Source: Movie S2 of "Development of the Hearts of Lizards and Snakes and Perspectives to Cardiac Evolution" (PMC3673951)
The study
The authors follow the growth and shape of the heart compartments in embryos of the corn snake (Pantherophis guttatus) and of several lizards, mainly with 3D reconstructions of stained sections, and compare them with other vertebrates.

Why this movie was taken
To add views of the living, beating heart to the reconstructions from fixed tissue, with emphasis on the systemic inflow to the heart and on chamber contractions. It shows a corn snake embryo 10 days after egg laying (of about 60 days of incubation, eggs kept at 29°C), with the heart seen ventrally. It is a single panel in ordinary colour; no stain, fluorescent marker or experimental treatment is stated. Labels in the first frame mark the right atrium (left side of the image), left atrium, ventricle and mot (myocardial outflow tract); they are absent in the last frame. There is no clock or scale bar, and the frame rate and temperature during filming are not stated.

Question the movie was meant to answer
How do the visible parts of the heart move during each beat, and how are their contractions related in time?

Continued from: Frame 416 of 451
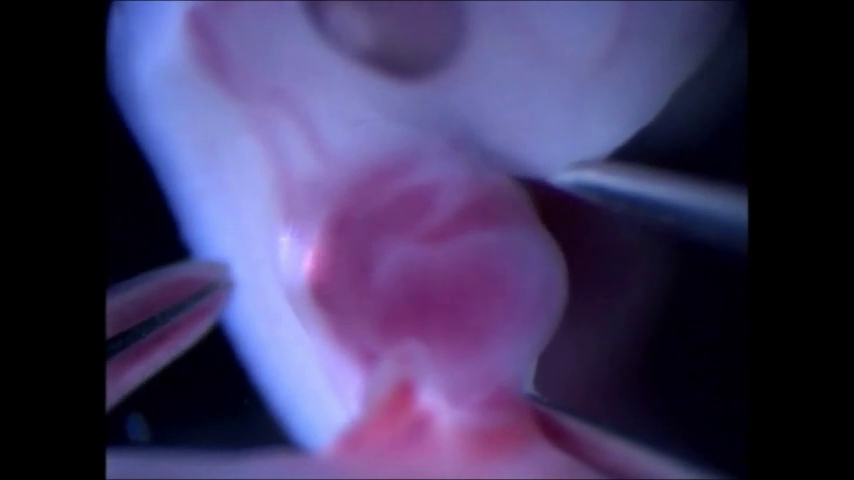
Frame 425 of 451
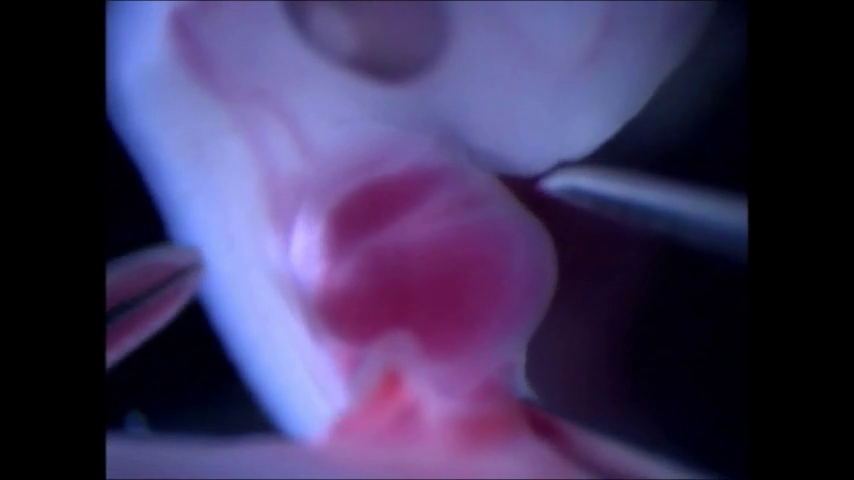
The atria finish emptying and the ventricle holds its full load, not yet visibly ejecting. Emptying is abrupt: the right atrium is still broad at frame 417 but a pale, collapsed fold by 419. The left atrial wedge keeps some tint at 419 and has largely paled by 421. This slight left lag may be only residual blood or overlap with the outflow tract, as earlier beats resolved none.

The ventricle darkens and widens into the right atrium's place by 421, then stays dense to 425. The plateau again fits atrioventricular delay plus early force development.

The outflow tract turns dense by 419, as atrial emptying completes, and its column deepens and sharpens through 425 while the ventricle does not pale. This supports the earlier reading that its refilling follows the onset of atrial emptying. Passive filling through an open outlet remains likely, with arterial reflux or a small early ejection not excluded.

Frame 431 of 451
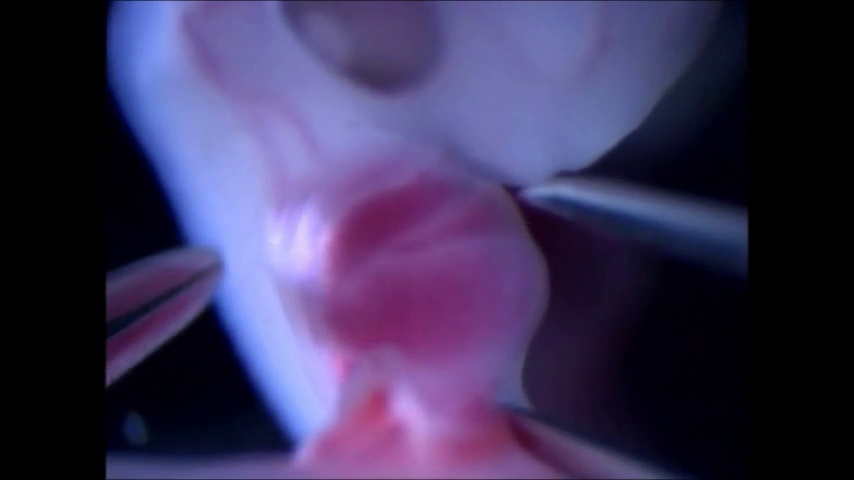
The ventricle begins ejecting, ending the filled pause. Its blood pool is at its densest through frame 426, starts to lighten at 427, is clearly paler by 428 to 430 and has lost about half of its gained tint by 431, most evidently toward its tailward and left sides, while its outline shrinks little. Paling starts about eight frames after the right atrium collapsed at 419, close to the eight or nine frames in the beat near frame 305. A repeatable lag is what atrioventricular delay plus force development would give.

The outflow tract stays dense and looks broader, especially beside the ventricle, so it is probably taking up the ejected blood while its own muscle is still relaxed. Its contraction is not visible yet.

The right atrium remains a pale, collapsed fold without a blood pool. A small blood-tinted area at its tailward end becomes more distinct from about 428, possibly the sinus venosus starting to refill, but the embryo is drifting and may simply uncover it. Left atrial refilling is not clear.

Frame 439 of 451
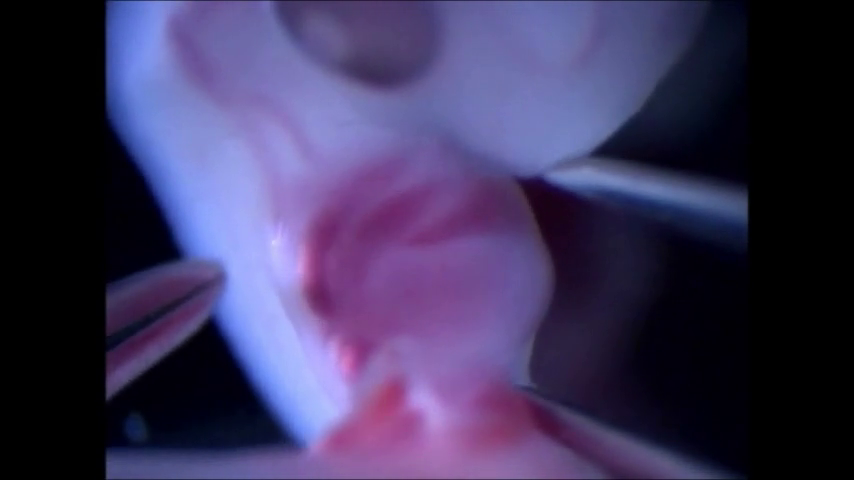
The ventricle completes most of its ejection while the right atrium refills. Ventricular blood fades steadily from frame 431 to about 436, then changes little, while the chamber draws back from the right atrium's place. The retreating ventricle probably makes room for the atrium, and may help to draw blood in by lowering pericardial pressure.

The right atrium's pale fold first shows a small blood-tinted area at its tailward end around frame 434 to 436, and by 438 a blood-tinted band lies along the ventricle. This does not establish a headward direction of filling, because glare from the wet surface hides the headward part of the fold at first, and in earlier beats the atrium darkened along its whole length at about the same time. The presumed sinus venosus patch also grows more distinct by 438 to 439, supporting the refilling suspected at 431, although the embryo is still drifting.

The outflow tract remains dense through most of the ventricular paling, then looks narrower and somewhat paler by 438 to 439, probably as its late contraction begins. The left atrial wedge appears tinted by 439, but overlap with outflow blood leaves its filling uncertain.

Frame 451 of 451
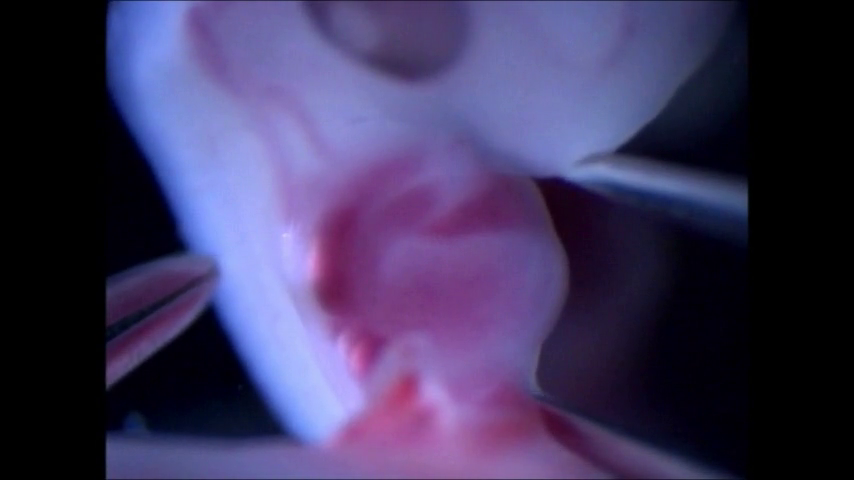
The outflow tract finishes its late contraction and the heart ends the movie in late filling, with both atria loaded and not yet contracting. The outflow column thins by about frames 443 to 445, leaving a pale band beside the left atrial wedge. The wedge now stands out as a separate dense pool, so left atrial filling, uncertain at 439, is clear, although the emptying tract may partly have unmasked it.

The right atrium deepens and broadens quickly to about frame 445, then changes little. The presumed sinus venosus patch grows denser alongside it and remains large, so its contraction is not yet evident. At the steady interval of about 42 frames, the next atrial emptying would fall near frame 458, after the movie ends. Meanwhile the ventricle's centre regains some tint while the atria stay full, again suggesting relaxation and passive filling.

Across the beats, the visible order is presumed sinus, both atria nearly together, ventricle, then outflow tract, as expected for a wave starting at the venous pole.

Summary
The embryonic heart works as a chain of muscular chambers, each loading the next, with haemoglobin showing where blood is. The opening labelled picture (frames 1 to 150) is a held still; live footage of beating starts at 151.

In each beat the presumed sinus venosus patch shrinks while the atria are still full, half emptying 5 to 10 frames before the atria. Both atria then empty within a few frames and load the ventricle (166, 289 to 296, 374 to 383). The ventricle stays dense and starts to pale about 11 frames after the atria have half emptied (300, 427), as expected from atrioventricular delay plus the time muscle needs to build force. The outflow tract thins last (305 to 315, 438 to 445), half emptied 2 to 7 frames after the ventricle.

The right atrium, and usually the left, starts refilling during ventricular ejection. The ventricle regains about a seventh of its full tint swing before the next atrial contraction (195, 319, 451), suggesting a little passive filling; the atrial kick supplies most of the visible load. Seven ventricular fillings recur every 42.4 to 43.4 frames, so the pacemaker is very steady. One frame in six is a repeat, as if 25 images per second had been stored at 30. If so, and if playback is in real time, a beat lasts about 1.4 s (about 42 per minute), at an unstated filming temperature.

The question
Largely answered for order, partly for mechanism. The order of visible emptying is clear and repeats: both atria nearly together, then ventricle, then outflow tract. Frames 195 and 451 show full atria and a lightly filled ventricle; 296 and 383 show collapsed atria, a loaded ventricle and a dense outflow tract; 305 to 319 show ventricular and then outflow emptying. The atria collapse abruptly and refill more slowly, while the ventricle widens and retreats beside the right atrium.

Sinus venosus contraction before the atria is likely. The patch is unlabelled here, but the companion view from the right (Movie S1, same age) labels the sinus venosus at the same place, tailward of the right atrium, and shows it pale before the atrium empties. In adult pythons and *Anolis*, a sinuatrial delay, about as long as the atrioventricular one, lets the sinus contract and help fill the right atrium (PMC5532247). Right and left atria empty within about two frames, in no fixed order. Blood tint shows neither electrical activation, pressure nor flow direction, and intervals in seconds rest on the assumed frame rate.

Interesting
First, the outflow tract fills within one to three frames of the ventricle and well before the ventricle pales (291 to 296, 377 to 383). The ventricular outlet may stay open during filling, or arterial blood may reflux before valves mature. In the early chick embryo the outflow tract shows no significant backflow and stays shut for about half the beat (PMC3402486), which argues against reflux if the snake is similar. I am sure of the timing, unsure of the route. Doppler optical coherence tomography or tracked blood cells would show flow direction.

Second, the ventricle widens into the right atrium's place as that atrium collapses, then retreats as it refills (383, 431 to 451). Ejection may help draw venous blood in within a tight pericardium. The exchange is clear; suction is a guess. Pressure recordings before and after opening the pericardium, with volumetric imaging, would test it.

Third, ventricular blood fades much more than the outline narrows (299 to 308, 427 to 436). Trabeculae may squeeze blood from many small spaces. I am moderately sure of the pattern, less of the cause, since the body wall obscures the ventricular edge. Fast three-dimensional imaging of wall and lumen, matched to sections, would test it.

